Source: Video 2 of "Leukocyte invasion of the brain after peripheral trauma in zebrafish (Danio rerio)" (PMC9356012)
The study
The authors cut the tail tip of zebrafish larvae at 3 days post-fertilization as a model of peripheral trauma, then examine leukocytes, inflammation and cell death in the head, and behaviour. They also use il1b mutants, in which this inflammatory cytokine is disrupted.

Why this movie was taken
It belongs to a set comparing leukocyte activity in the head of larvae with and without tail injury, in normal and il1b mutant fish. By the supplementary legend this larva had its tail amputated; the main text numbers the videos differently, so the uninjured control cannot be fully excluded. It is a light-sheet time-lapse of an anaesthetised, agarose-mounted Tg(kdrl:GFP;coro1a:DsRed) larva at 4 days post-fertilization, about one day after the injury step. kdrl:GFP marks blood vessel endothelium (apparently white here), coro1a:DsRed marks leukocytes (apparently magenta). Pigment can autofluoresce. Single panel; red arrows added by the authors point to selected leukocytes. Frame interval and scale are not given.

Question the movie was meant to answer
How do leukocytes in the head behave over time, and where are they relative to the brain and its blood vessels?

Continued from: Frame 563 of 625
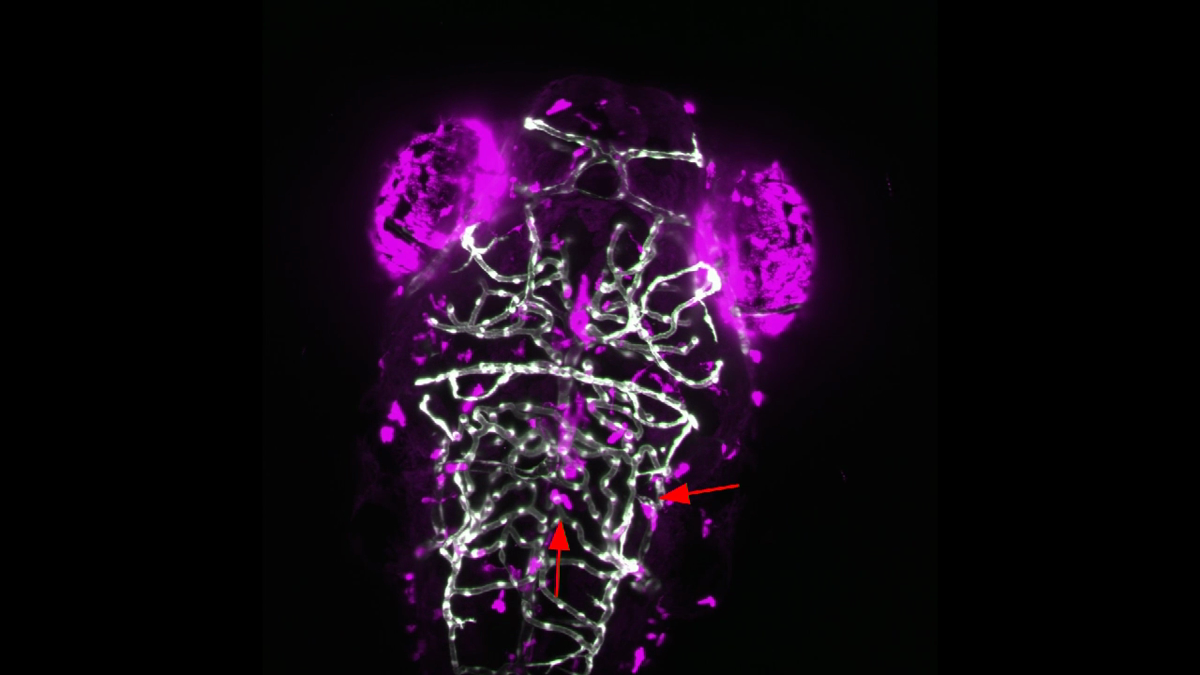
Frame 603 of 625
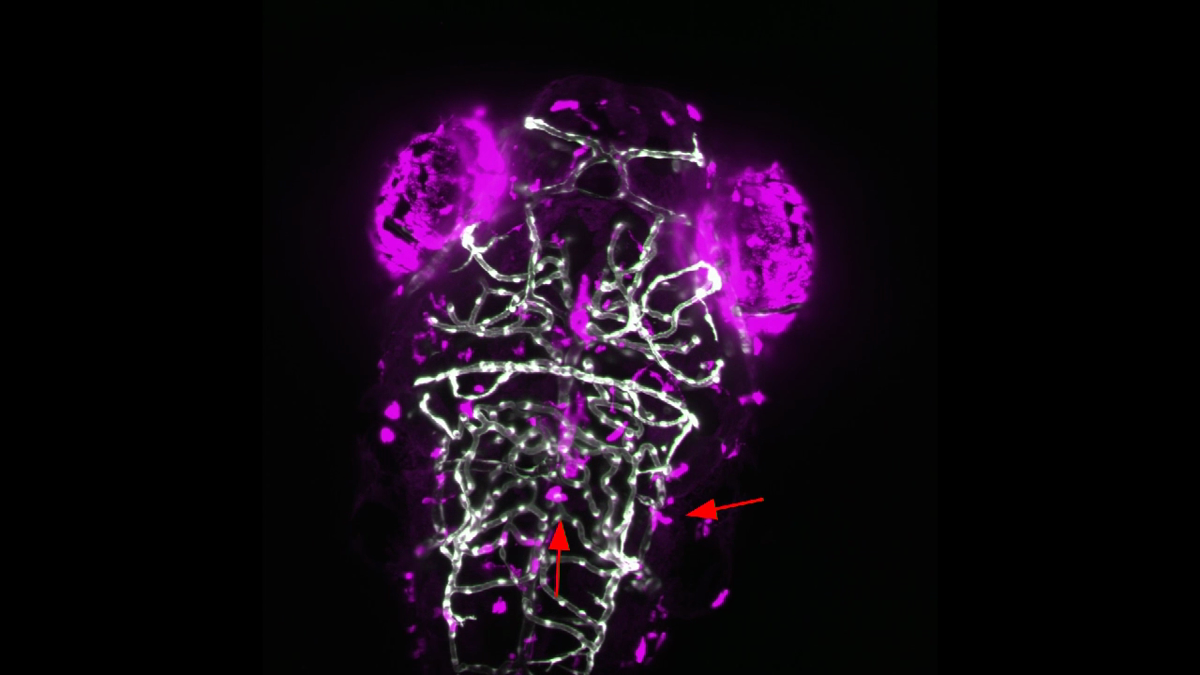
The two arrowed leukocytes diverge: one gathers itself near the midline while the other leaves the hindbrain's edge outward. The gap cell loses its two lobes by about frame 583 and becomes a compact dome with a small side projection, with a slight further shift toward the midline. This fits one lobe being withdrawn as the actin cortex contracts, so its bending was repolarisation rather than commitment to a new direction.

The lateral cell crosses the lateral vessel. It bulges on the outer side at 565–576, draws its inner body across by 583 and then extends outward, reaching into the flank by 603. The apparent fork is probably this cell overlapping the narrow leukocyte that has stayed on the vessel throughout. Passing beside that cell and over the tube favours crawling outside the lumen, though projection still hides the wall.

The posterior cell draws in its stem, consistent with rear retraction. Signal along the posterior near-midline vessel is gone by 570, so that passage was short; several new segments fit neighbouring vessels at 603, probably more blood-borne cells. One flank leukocyte elongates and moves outward, while most midbrain cells stay local.

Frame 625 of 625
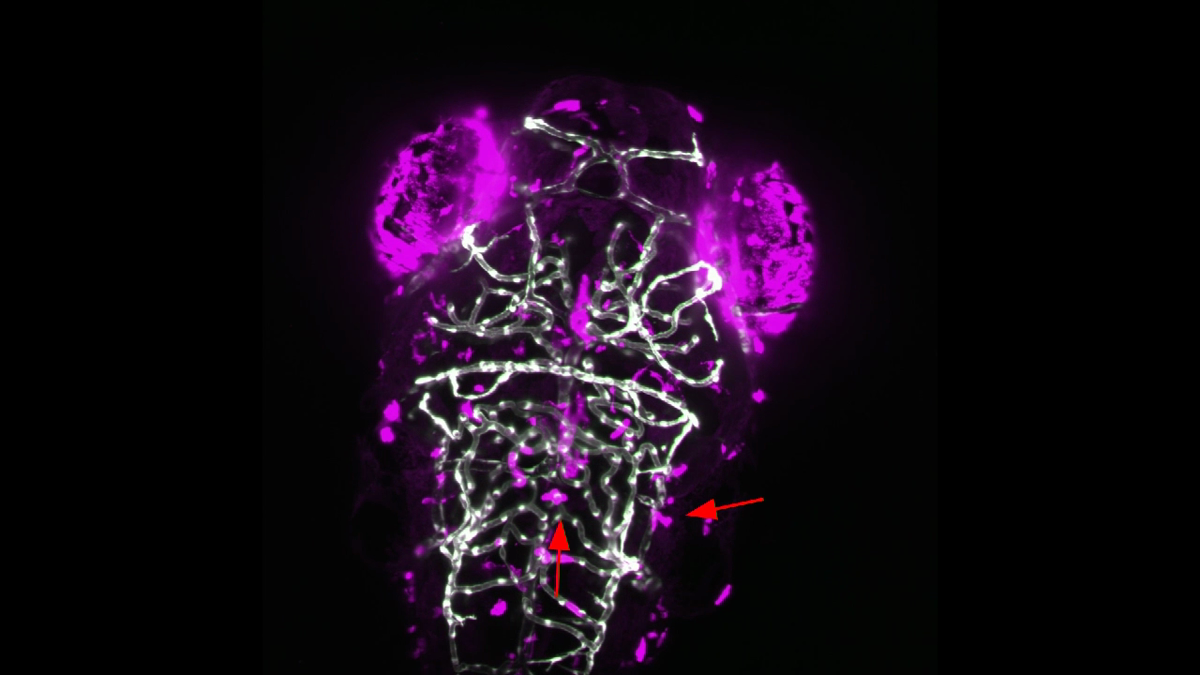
Blood-borne leukocytes appear to pass through the hindbrain vessels in one last group while the tissue-associated cells barely move. The segments on posterior vessels are largely replaced from frame 615 by a C-shaped signal following a vessel curve beside the midline, patches on the near-midline vessel and its cross-branch, and a short rod fitting an oblique vessel. All lie within one recorded time point, so they do not show lasting arrest.

The arrowed gap cell only changes from a dome to a flatter body with small projections. The lateral cell keeps its outward limb beyond the lateral vessel, beside the stationary leukocyte. The posterior leukocyte that came in from the opposite flank remains in its gap between vessels.

Overall, the movie supports brief vascular passage, slow crawling along, across and between vessels, and local surveillance in the midbrain. The gap cell and the posterior cell probably lie in tissue, but no wall crossing was resolved, and one larva cannot credit injury or Il1b.

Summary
Leukocytes in this larval head behave in at least three ways around a vascular network that keeps its pattern; the hindbrain as a whole slides forward by about one vessel width, mostly late. First, cells appear over hindbrain vessels, match their shape and vanish, almost always at one of the 50 recorded time points, each held for about 12 frames: a crescent at 51–64, forked and U-shaped cells at 177–188, a long segment at 253–264, another crescent at 503–514 and a group at 615–625. These are most likely blood-borne cells. Second, others crawl slowly. One leaves the hindbrain's lateral edge, reaches a longitudinal vessel by about 65, spreads into the gap beyond by 339 and ends near the midline. On the other side an unarrowed flank leukocyte reaches the lateral vessel junction by about 170, passes to its inner face by 303 and enters the hindbrain space by 389. A third moves backward from the transverse vessel, takes a side branch by 491 and crosses the lateral vessel outward by 603, assuming its identity held when its arrow disappeared around 315. Third, most small midbrain cells stay local, as expected of surveying microglia. Persistent midline and eye signal is probably pigment.

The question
The movie answers this partly. It shows brief vascular passage, slow crawling along, across and between vessels, and local shape change. Positions relative to vessels are clear only in projection. Two leukocytes approach from opposite lateral edges and end away from the lateral vessels (from 353 and from about 389), probably in brain tissue, but overlying meninges or another depth cannot be excluded, and no wall crossing is resolved. coro1a does not separate leukocyte types, and without a frame interval speeds are unknown. In the companion larva labelled uninjured, the same count of one-time-point vascular patches is far lower, about 0.2–0.3 against 2 per time point. That fits more leukocyte traffic after injury, but with one larva per condition it could also reflect blood flow, stage or individual variation. Counts were low in both il1b mutant larvae, with or without injury, but their vessels are dimmer, so Il1b's role stays open.

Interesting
First, brief vascular cells are rare until about frame 115 and common afterwards, about 2.5 patches per time point, and several sites are used repeatedly. Their apparent synchrony is mostly the sampling: most are seen once, and the counts vary only a little more than chance. Confidence is moderate for passage and for the increase, low for pulses. Fast imaging with labelled plasma and red cells would separate more circulating leukocytes from slower flow.

Second, the hindbrain's lateral edge may be a two-way route. One leukocyte leaves inward beside a stationary cell, and much later another crosses outward at almost the same place, while the opposite edge admits a third. Inward entry need not be an injury response: embryonic microglial precursors reach the midbrain from its lateral periphery independently of circulation (PMC9386030). Confidence is moderate for the paths, low for a shared gateway. Depth-resolved tracking with meningeal and vessel-wall markers, in many larvae, would test it.

Third, midbrain signal keeps its place better than hindbrain signal (overlap after five time points about 0.78 against 0.62), whereas the two regions are similar in the uninjured companion (0.77 and 0.80). This suggests resident microglia beside more mobile neutrophils or macrophages. Confidence is moderate for the contrast, low for identity or an injury effect. Combining mpx, mpeg1 and microglial markers such as 4C4 or apoeb would identify them.

